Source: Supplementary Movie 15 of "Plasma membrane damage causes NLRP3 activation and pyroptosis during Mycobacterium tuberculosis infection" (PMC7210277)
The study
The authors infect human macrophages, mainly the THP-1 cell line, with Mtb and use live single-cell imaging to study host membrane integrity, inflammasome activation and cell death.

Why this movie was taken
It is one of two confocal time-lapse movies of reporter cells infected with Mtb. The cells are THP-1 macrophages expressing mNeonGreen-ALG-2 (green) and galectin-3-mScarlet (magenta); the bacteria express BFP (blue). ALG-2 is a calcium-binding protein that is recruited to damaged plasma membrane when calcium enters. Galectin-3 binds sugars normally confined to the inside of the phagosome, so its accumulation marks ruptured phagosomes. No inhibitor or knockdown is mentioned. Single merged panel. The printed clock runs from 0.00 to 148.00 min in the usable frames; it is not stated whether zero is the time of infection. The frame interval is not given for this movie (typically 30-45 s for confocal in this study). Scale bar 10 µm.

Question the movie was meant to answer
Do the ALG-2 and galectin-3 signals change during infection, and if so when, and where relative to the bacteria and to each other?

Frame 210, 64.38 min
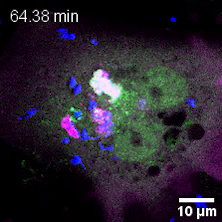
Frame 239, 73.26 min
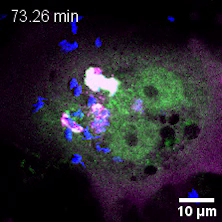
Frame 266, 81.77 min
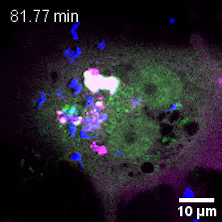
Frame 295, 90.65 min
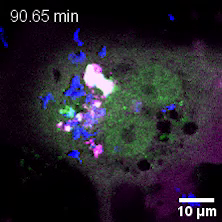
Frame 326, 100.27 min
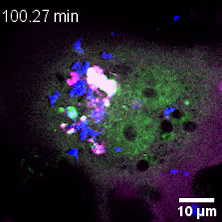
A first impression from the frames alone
Two cell-wide ALG-2 pulses coincide with loss of a vacuole touching Mtb; vacuoles may be calcium reservoirs that bacteria breach. Seen: ALG-2 rises over both nuclei at about 67-69 and 100.6-101.5 min. In each episode a large reporter-excluding vacuole beside bacteria shrinks or disappears. In the first, the neighbouring bacterial group turned galectin-3-positive at 65.5 min and the vacuole lumen looks faintly galectin-3-filled at 67.3 min. In the second, a diffuse galectin-3 patch occupies the lost vacuole's place by 103.6 min. Established: endocytic or macropinocytic vacuoles can hold far more calcium than cytosol, and ALG-2 responds to calcium. Inference: rupture of a spacious vacuole next to, or continuous with, an Mtb compartment could release lumenal calcium and give a global pulse, while tight phagosomes hold too little volume to do so. This would explain why most phagosome ruptures give no nuclear ALG-2 rise. The pulse near 43 min has no clear vacuole loss, so this would be only one of several sources.

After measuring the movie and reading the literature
Vacuole beside tuberculosis bacteria collapses as calcium reporter pulses
In one infected macrophage, a fluid-filled vacuole beside tuberculosis bacteria collapsed in two of three calcium-reporter pulses, but the reporter rose no later than the collapse, so the vacuole has not been shown to be the calcium source.

The tests that would settle the calcium source (a calcium dye, a fluid-phase vacuole marker, calcium-free medium) are absent. The one available test, order of onset, does not favour the vacuole: ALG-2 rises with, or one to four frames before, vacuole loss. The finding rests on two events in one cell.

This macrophage has spacious vacuoles beyond its two nuclei, with small groups of Mtb touching them. Three main nuclear ALG-2 rises occur before death, near 43, 67 and 100 min. Two of the three coincide with loss of a vacuole; in the first, equally large, vacuole area rises. The losses persist when area is measured only in the galectin-3 channel, and nuclear galectin-3 stays flat.

Near 65.5 min galectin-3 coats the bacterium by the vacuole. At 67.3 min the coat is fading and the lumen turns magenta without ALG-2, a value unmatched in 246 vacuole measurements. The vacuole then shrinks to a third while ALG-2 rises at the bacterium. I infer that the two compartments became continuous; this was seen once, and the bacterium then leaves the plane, so local movement remains possible. An ALG-2 event elsewhere had also begun about 1.5 min earlier.

Near 100 min ALG-2 rises around the bacterium/vacuole contact. The main vacuole vanishes over about 2 min and its site fills with galectin-3 and ALG-2. Rupture in place fits well.

Plasma-membrane damage is a sufficient calcium source: the paper shows calcium and propidium iodide entry at ALG-2 events and none at galectin-3 events, and movies 17 and 19 show this without visible vacuole loss. Eight of eight galectin-3 arrivals here gave no immediate nuclear rise, which fits both the paper and the reader's idea. A big ALG-2 bloom at 109-118 min also gave none, so what makes a pulse cell-wide is unexplained. None of the five other movies shows the pairing, but none had a suitable vacuole. A silica compartment filled with galectin-3 with little ALG-2 change.

Fig. 6a shows this cell only before both losses, and I found no treatment of them. The nearest parallel opened is Shigella, where macropinosomes touch the rupturing vacuole but never take galectin-3.

Verdict: the observation is confirmed. Vacuole breach is likely. A calcium reservoir is unsupported by timing and improbable, though not excluded.

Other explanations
1. Plasma-membrane damage by Mtb admits extracellular calcium; vacuole loss is a consequence or bystander (about 55% as main calcium source). For: the paper's Calbryte and PI data, movies 17 and 19, the equally large 43 min pulse without vacuole loss, ALG-2 not later than collapse. Against: pulse 2 centres beside the nuclei in this plane (membrane above and below not seen), and a large ALG-2 bloom on Mtb at the left edge (local green 42 to 180, 109-118 min) gave no nuclear rise, G/R 1.7 falling to 1.5, so local ALG-2 alone does not predict a pulse.

2. Vacuole opens to or fuses with the plasma membrane, so calcium is extracellular via the vacuole and galectin-3 is flushed out (about 15%). For: coat and lumen signal gone within about 0.4-0.7 min. Untested: no fluid-phase marker.

3. Vacuolar reservoir, as proposed (about 12%). For: shared site and time in 2 events. Against: onset order, 43 min pulse, movie 22, separate left source in pulse 1.

4. Vacuole moves or deforms out of plane in a calcium-driven contraction (about 25% for pulse 1, where the bacterium leaves the plane by f223 and the right vacuole also shrinks; under 10% for pulse 2). It does not explain the lumenal galectin-3 flash.

5. Coincidence of vacuole loss with pulses (about 15%).

These are not all exclusive: 1-3 concern calcium source, 4-5 concern the vacuole loss.

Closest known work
Nearest opened: PMC7210277 (source): ALG-2 with calcium influx at Mtb, galectin-3 rupture without calcium signal, read as plasma-membrane damage. It leaves out vacuoles.

PMC4868309 (opened, passages): Shigella; macropinosomes border the bacterial vacuole in 73% of galectin-3-marked ruptures (n=30) and come into contact, but galectin-3 never labelled macropinosomes. Here galectin-3 enters the vacuole, in 1 event.

PMC6023832 (opened, passages): giant endocytic vacuoles in pancreatic acinar cells can rupture into cytosol or fuse with the plasma membrane. No bacteria.

PMC12865045 (opened, passages): lysosomal damage is held to leak calcium locally and engage ALG-2. Lysosomes, local.

PMC6282207 (opened, passages): Mtb effectors and calcium-dependent ESCRT at damaged endomembranes; no vacuole pulse in the passages read.

Not opened, abstract only: PMC7416114, PMC7485983, PMC8755444 (candidalysin calcium oscillations).

Left as new: lumenal galectin-3 in a neighbouring spacious vacuole just before its loss (1 event), and vacuole loss at the Mtb contact in 2 of 3 pulses, in one cell.

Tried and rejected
- First fixed-box nuclear traces were misplaced; replaced by tracked discs.
- All-channel vacuole threshold could be biased by green haze; repeated in red only; losses persist.
- Global focus or gain rejected; local z-motion of the pulse 1 bacterium NOT rejected.
- Partial-volume cytosol as the f220 lumen signal rejected (green 0.7).
- Vacuole-first order tested with onset thresholds: not supported.
- Vacuole loss at the 43 min pulse searched for: area rises 16%.
- Local ALG-2 as sufficient for a pulse: rejected by the 109-118 min bloom.
- Circular-shift coincidence test: too few events to rely on.
- Movie 17 nuclear ROI flat (186-197) while Calbryte doubled, possibly because green is near display ceiling; so this measure is negative there. Movie 19 nuclear ROI rises 101 to about 125.
- Movies 14 and 20 were inspected on sampled frames only.

